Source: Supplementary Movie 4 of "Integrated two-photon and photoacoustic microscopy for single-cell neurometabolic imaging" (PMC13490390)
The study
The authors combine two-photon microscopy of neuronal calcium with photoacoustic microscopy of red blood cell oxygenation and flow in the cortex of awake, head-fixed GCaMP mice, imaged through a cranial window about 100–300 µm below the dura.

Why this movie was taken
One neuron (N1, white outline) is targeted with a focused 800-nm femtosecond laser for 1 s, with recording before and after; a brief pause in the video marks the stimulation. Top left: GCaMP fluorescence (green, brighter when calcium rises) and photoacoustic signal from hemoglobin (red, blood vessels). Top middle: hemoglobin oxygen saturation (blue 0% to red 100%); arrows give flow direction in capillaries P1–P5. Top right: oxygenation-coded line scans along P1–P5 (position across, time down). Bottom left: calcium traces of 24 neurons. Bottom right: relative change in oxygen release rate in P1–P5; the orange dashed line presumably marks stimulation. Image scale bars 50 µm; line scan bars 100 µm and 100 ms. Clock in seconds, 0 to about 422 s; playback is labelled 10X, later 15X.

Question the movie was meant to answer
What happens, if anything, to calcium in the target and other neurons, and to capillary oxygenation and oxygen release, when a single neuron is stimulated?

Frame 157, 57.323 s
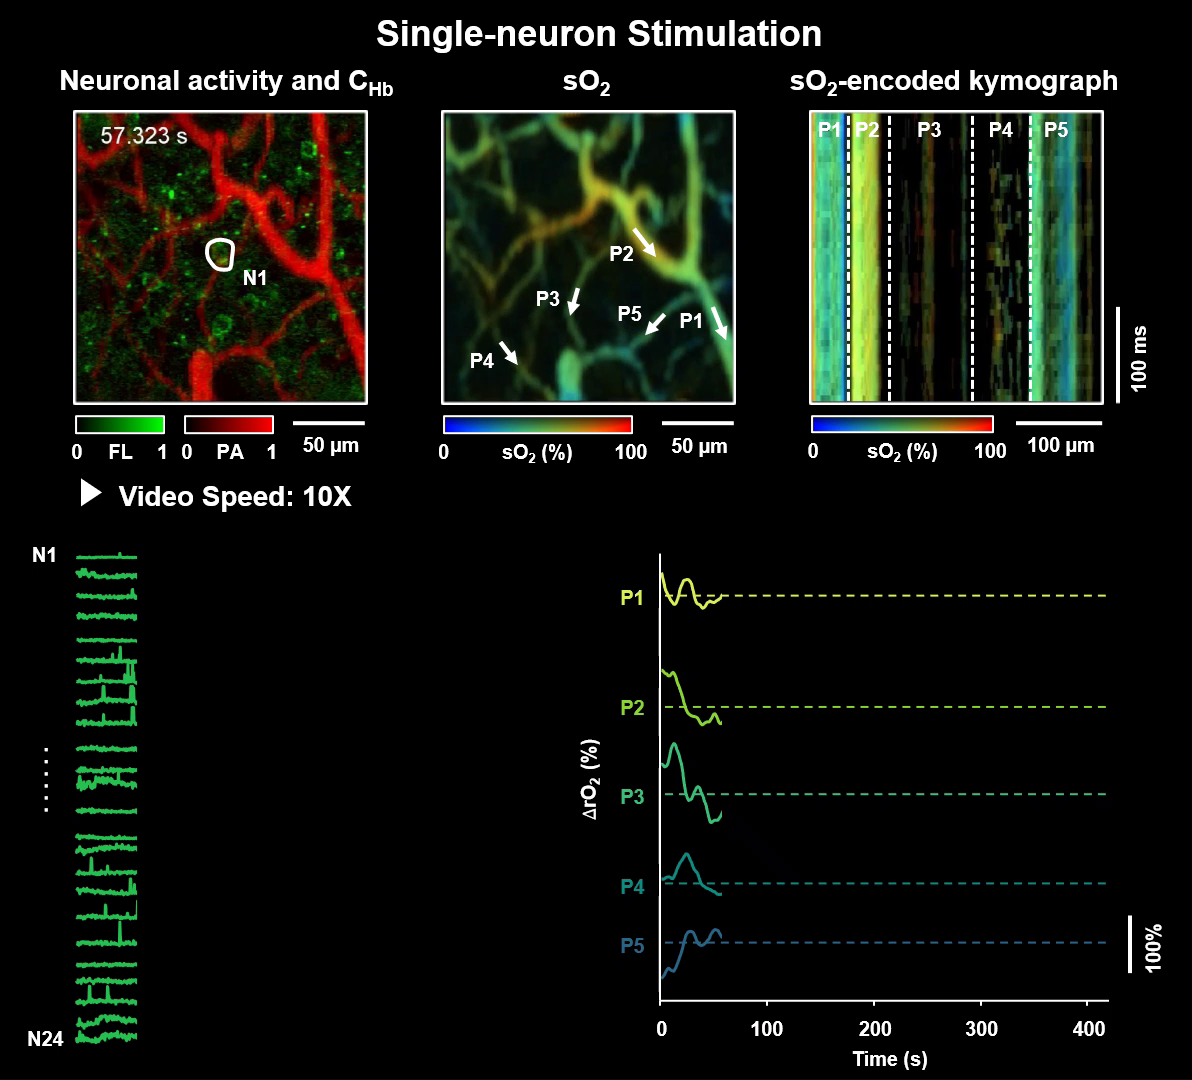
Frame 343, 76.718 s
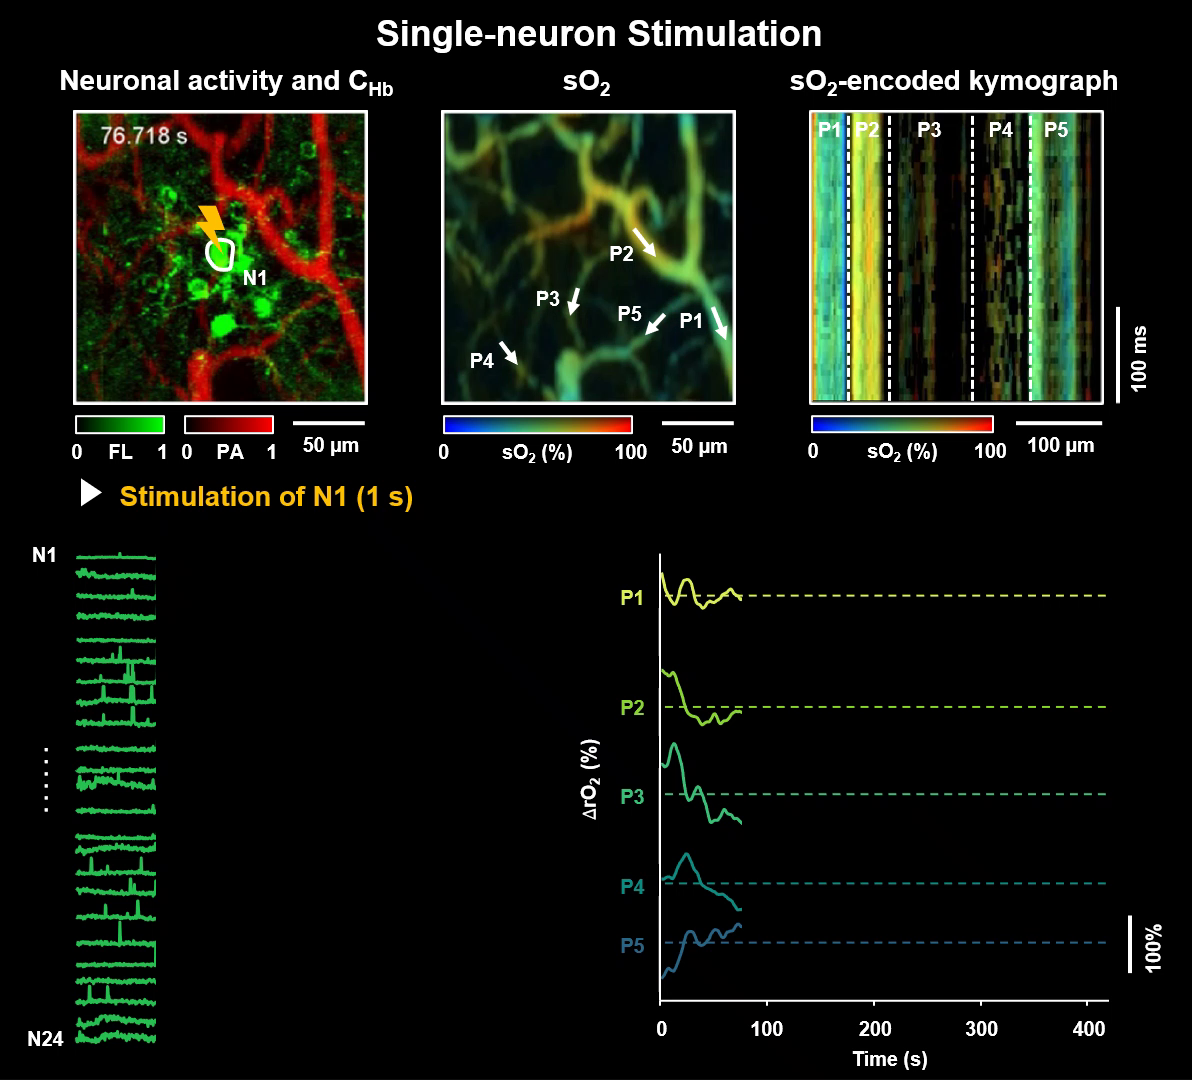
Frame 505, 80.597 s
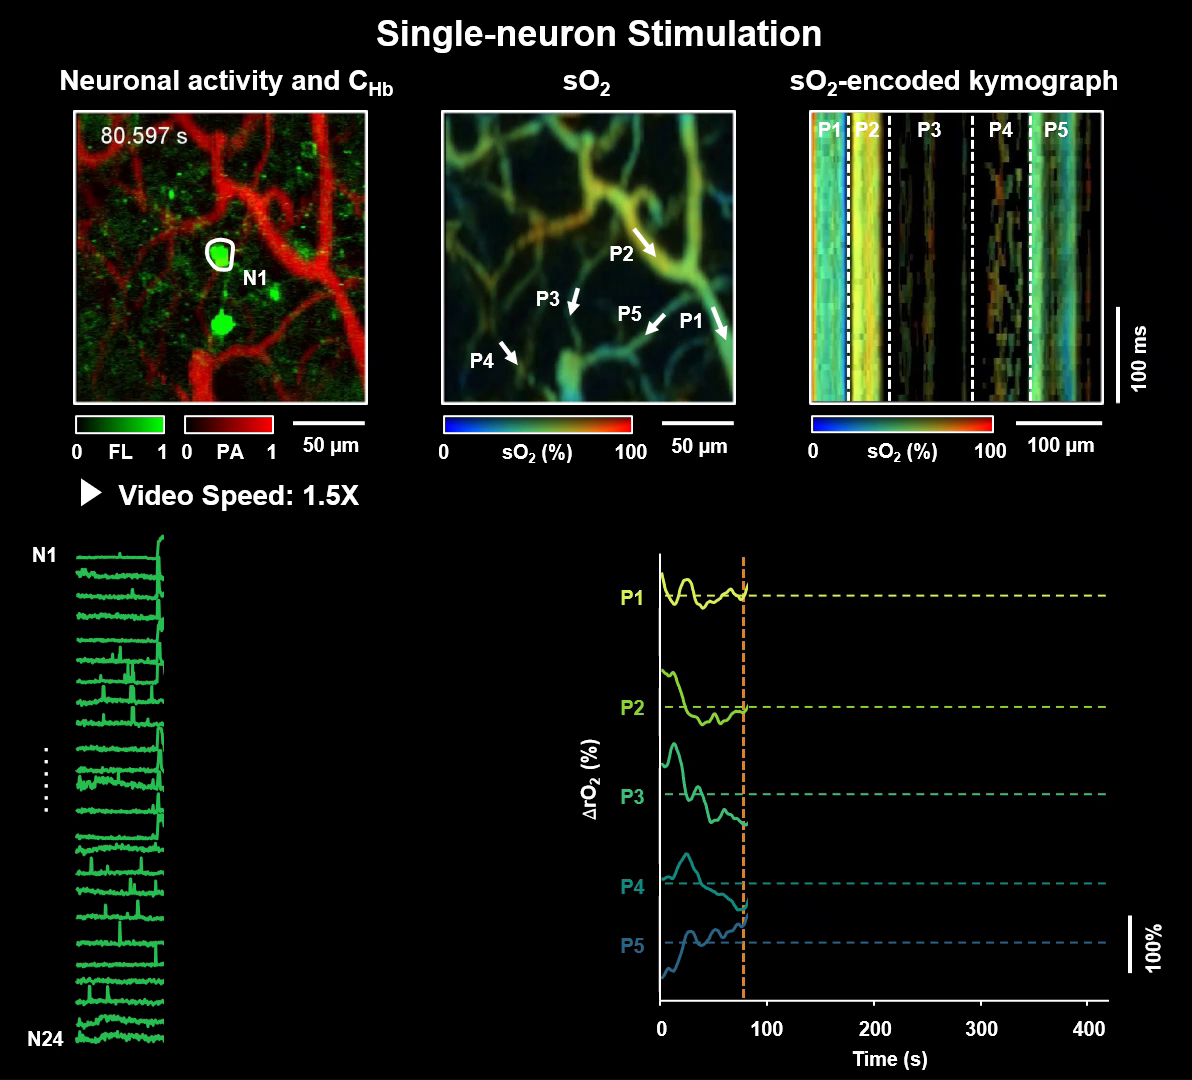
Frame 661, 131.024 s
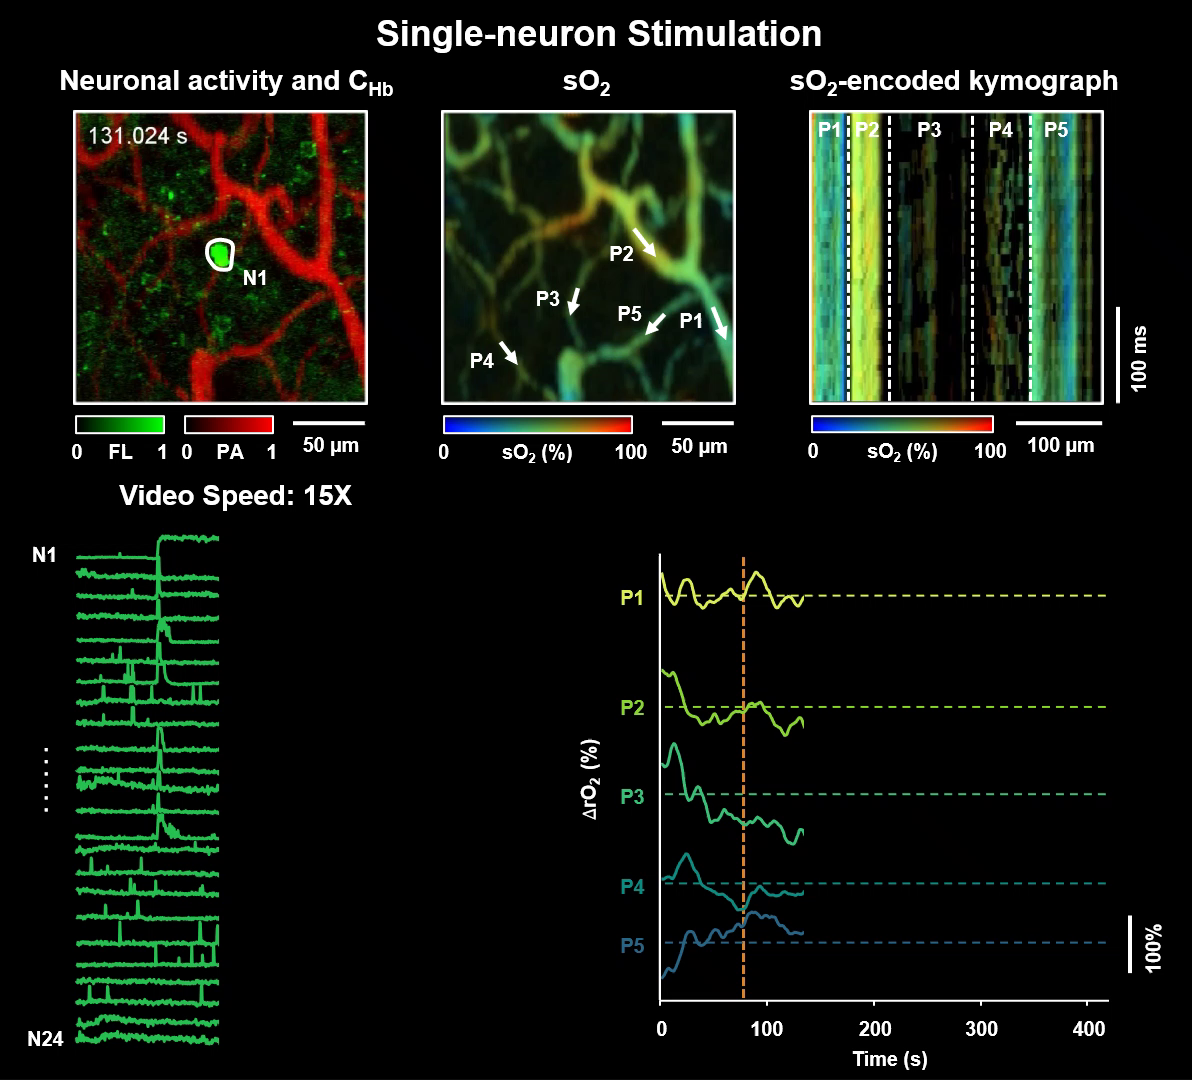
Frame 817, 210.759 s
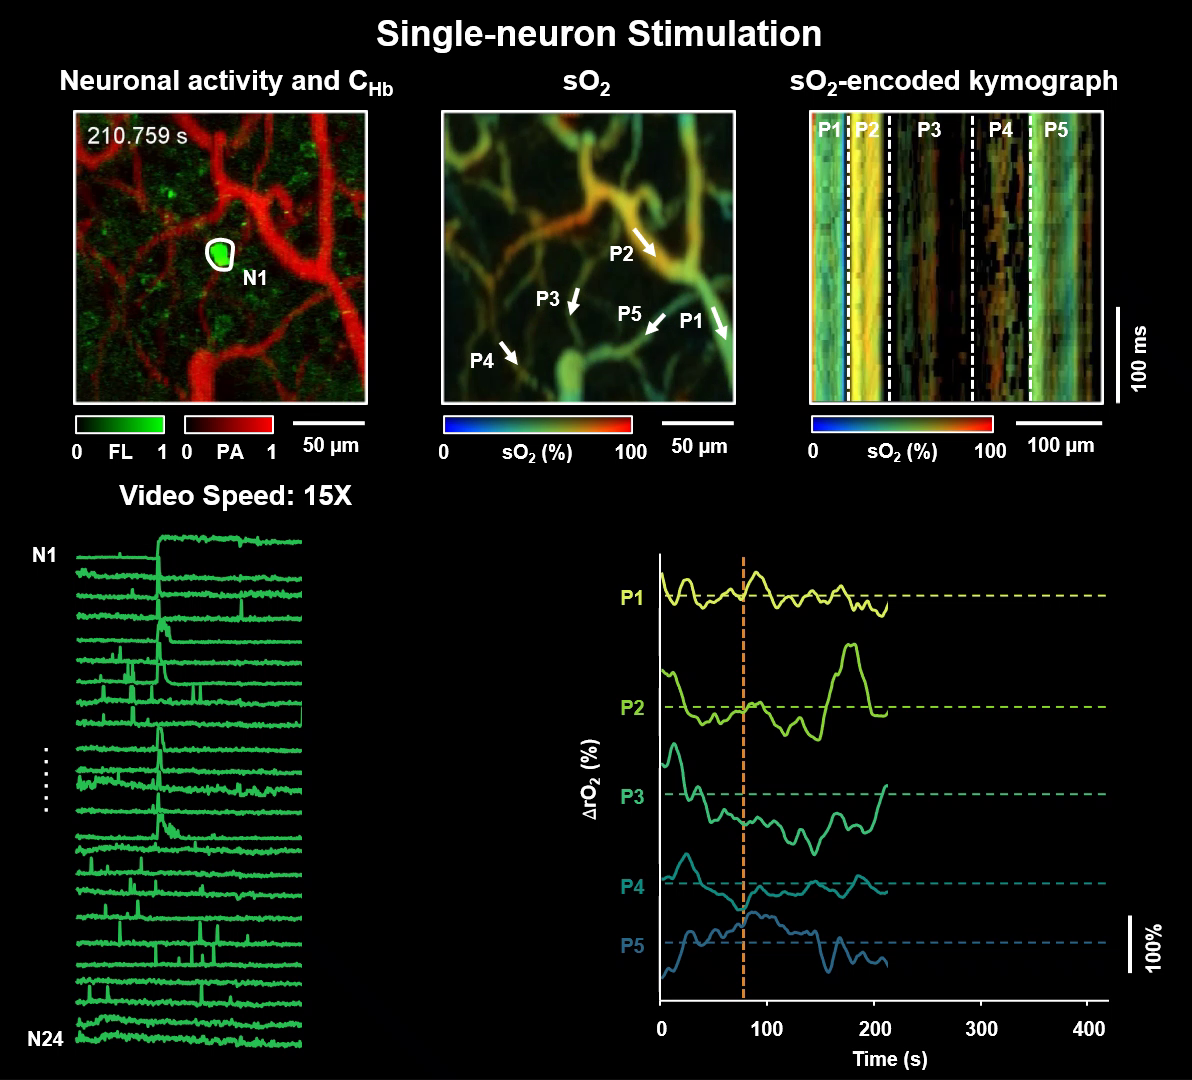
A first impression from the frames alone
A slow second phase of recruitment continues after the light is off. Seen: one cell about 50 µm from N1 is near rest in the first post-pulse image and brightens 0.4 s later. A small cell beside the large soma toward P5 peaks near 78.0 s, and the junction soma brightens until about 79.7 s. Known: monosynaptic spread takes milliseconds, whereas diffusing ATP, glutamate or potassium and glial calcium waves spread over seconds. Inference: a chemical or glial signal leaving the irradiated spot could recruit late cells, although slow afterdischarge would also fit. The 1.7 s imaging gap at the pulse hides the first order of events.

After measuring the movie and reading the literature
One neuron lights up after the laser stops
After a one-second laser hit on one neuron in one mouse's brain, most responding spots were already lit in the first picture; of three cells said to join late, only one, about 50 micrometres away, really did, and what delayed it cannot be told from this movie.

The tests that would separate causes (imaging through the pulse, drug blocks, ATP or glial sensors, repeats) cannot be run on this movie, and one test I could run went partly against my reading.

After a one-second, ~100 mW pulse on N1, the first new image shows a lit patch of cells and processes. The claim was that recruitment continues slowly, perhaps by a chemical or glial signal.

One of the three cells cited is a late recruit. A soma 51 µm to the upper left is modestly raised in the first image (64 against 36), jumps to 174 in the next and is nearly off by 79.3 s. It is unsaturated and has no other event in 422 s. The small right cell and the junction soma were already active in the first image (132 against 47; 86 against 14); their later peaks are flare-ups.

With N1 excluded, 23 of 24 peaks had passed half-maximum in the first image, some farther out than the late soma. At a lower threshold it is 34 of 36. So no onset front is visible at this sampling. However, 11 of the 24 reach their maximum later, and peak time rises with distance (rho 0.45, p 0.03; at a stricter threshold rho 0.64, p 0.002; at a looser one rho 0.22, p 0.20). From the first to the second image 1 of 12 peaks within 45 µm brightens, against 7 of 12 beyond. Small patches 60-76 µm out peak only at 77.58 s. These peaks are not independent cells, and quickly fading processes near N1 could produce the same trend. The spread may therefore be partly ordered by distance; a front inside the 1.7-s gap is not excluded.

I favour prolonged uneven firing after a near-simultaneous activation, at about 50%, over slow chemical or glial spread at about 25%. Repeated falls and re-peaks support firing. Neither is tested. A coincidental spontaneous event is unlikely, roughly 3-6% per step for the whole field.

The paper reports the neighbour response and calls it synaptic and, in review, transient under 5 s; onset order is not discussed in the passages read. Fig. 4 is not available. A second stimulation in the review file shows no immediate neighbours, then others later.

Slow recruitment after disturbing one neuron is known in culture (PMC10673841). What is left as new is one late soma in one trial, of unknown cause.

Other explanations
(a) Slow chemical, gap-junction or glial spread (ATP, glutamate, potassium), about 25%. For: later peaks farther out at thresholds 60 and 80; left soma at 51 µm roughly 1-2 s after light-on gives about 25-50 µm/s (inference; exact pulse time unknown), near the ~50 µm/s of PMC10673841. Against: farther structures were already past half-maximum; trend absent at threshold 40; left soma is off within about 2 s. A front passing in the gap is not excluded.
(b) Dendrite-to-soma calcium spread within the late cell, about 10%. For: link +27 and near process +14 before the soma peaks. Against: soma is already +29 then; far neurite rises only with the soma (-1 then +28); ownership of upper processes unproven.
(c) Coincident spontaneous event, about 5-10%. Whole-field pre-pulse rate at threshold 60 is 6 events in 68 decoded frames, about 3% per step; at threshold 40, 11 events, about 6% (pre-pulse frames undersampled, so these are low estimates). This soma has no other event.
(d) Display, motion or scan artefact, under 5%. Row-scan delay is below 0.28 s, the signal is unsaturated and lasts five to six images. Image registration was not measured.

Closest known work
Nearest: PMC10673841 (opened, passages). Pressing on one cultured neuron evokes calcium plateaus in about a third of neighbours, spreading at ~50 µm/s, gap-junction mediated, unaffected by TTX or synaptic blockers. Same: membrane disturbance of one neuron, neighbours respond over seconds. Differs: culture, mechanical, 67 fields, drugs. Left as new here: a single late soma in awake cortex after a femtosecond hit, n = 1, cause unknown.
PMC4701926 (opened, passages): 800-nm femtosecond irradiation (3 s, 20-30 µm area) in embryonic cortex in vivo, waves 119 ± 80 µm/s, suramin-sensitive. Differs: embryo, larger spot, real front.
PMC5911487 (opened, passages): driving one L2/3 neuron recruits <0.75-1% of neighbours within ~200 µm; several somata lit here exceed ordinary drive (inference).
PMC11905346 (opened, passages): two-photon optogenetic influence maps, nearby positive, farther negative; nothing on a late phase in the passages read.
PMC6274492 (opened, passages): laser ablation of one cultured neuron lowers network activity.
PMC5640625 (search abstract only): cultured astrocyte waves by gap junctions and ATP.

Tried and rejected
Withdrawn: my earlier statement that no distance dependence is visible. Half-maximum onset shows none at this sampling, but time of peak does at thresholds 60 and 80, not at 40. Withdrawn: "24 of 25", which counted N1 itself; it is 23 of 24 without N1.
Outward-moving brightness band: not seen, though the 52-62 µm band stays flat while others fall. Later recruits: detector found none after 77.15 s, but it requires >80 px and misses the small outer patches of a check. Held frames: 343-433 add no time points. Saturation: N1 and the bottom cell (over 70% of pixels) give no usable peak time. Movie 3 as a second example: decays over a minute and starts in its first post-laser image. Fig. 4 could not be shown.

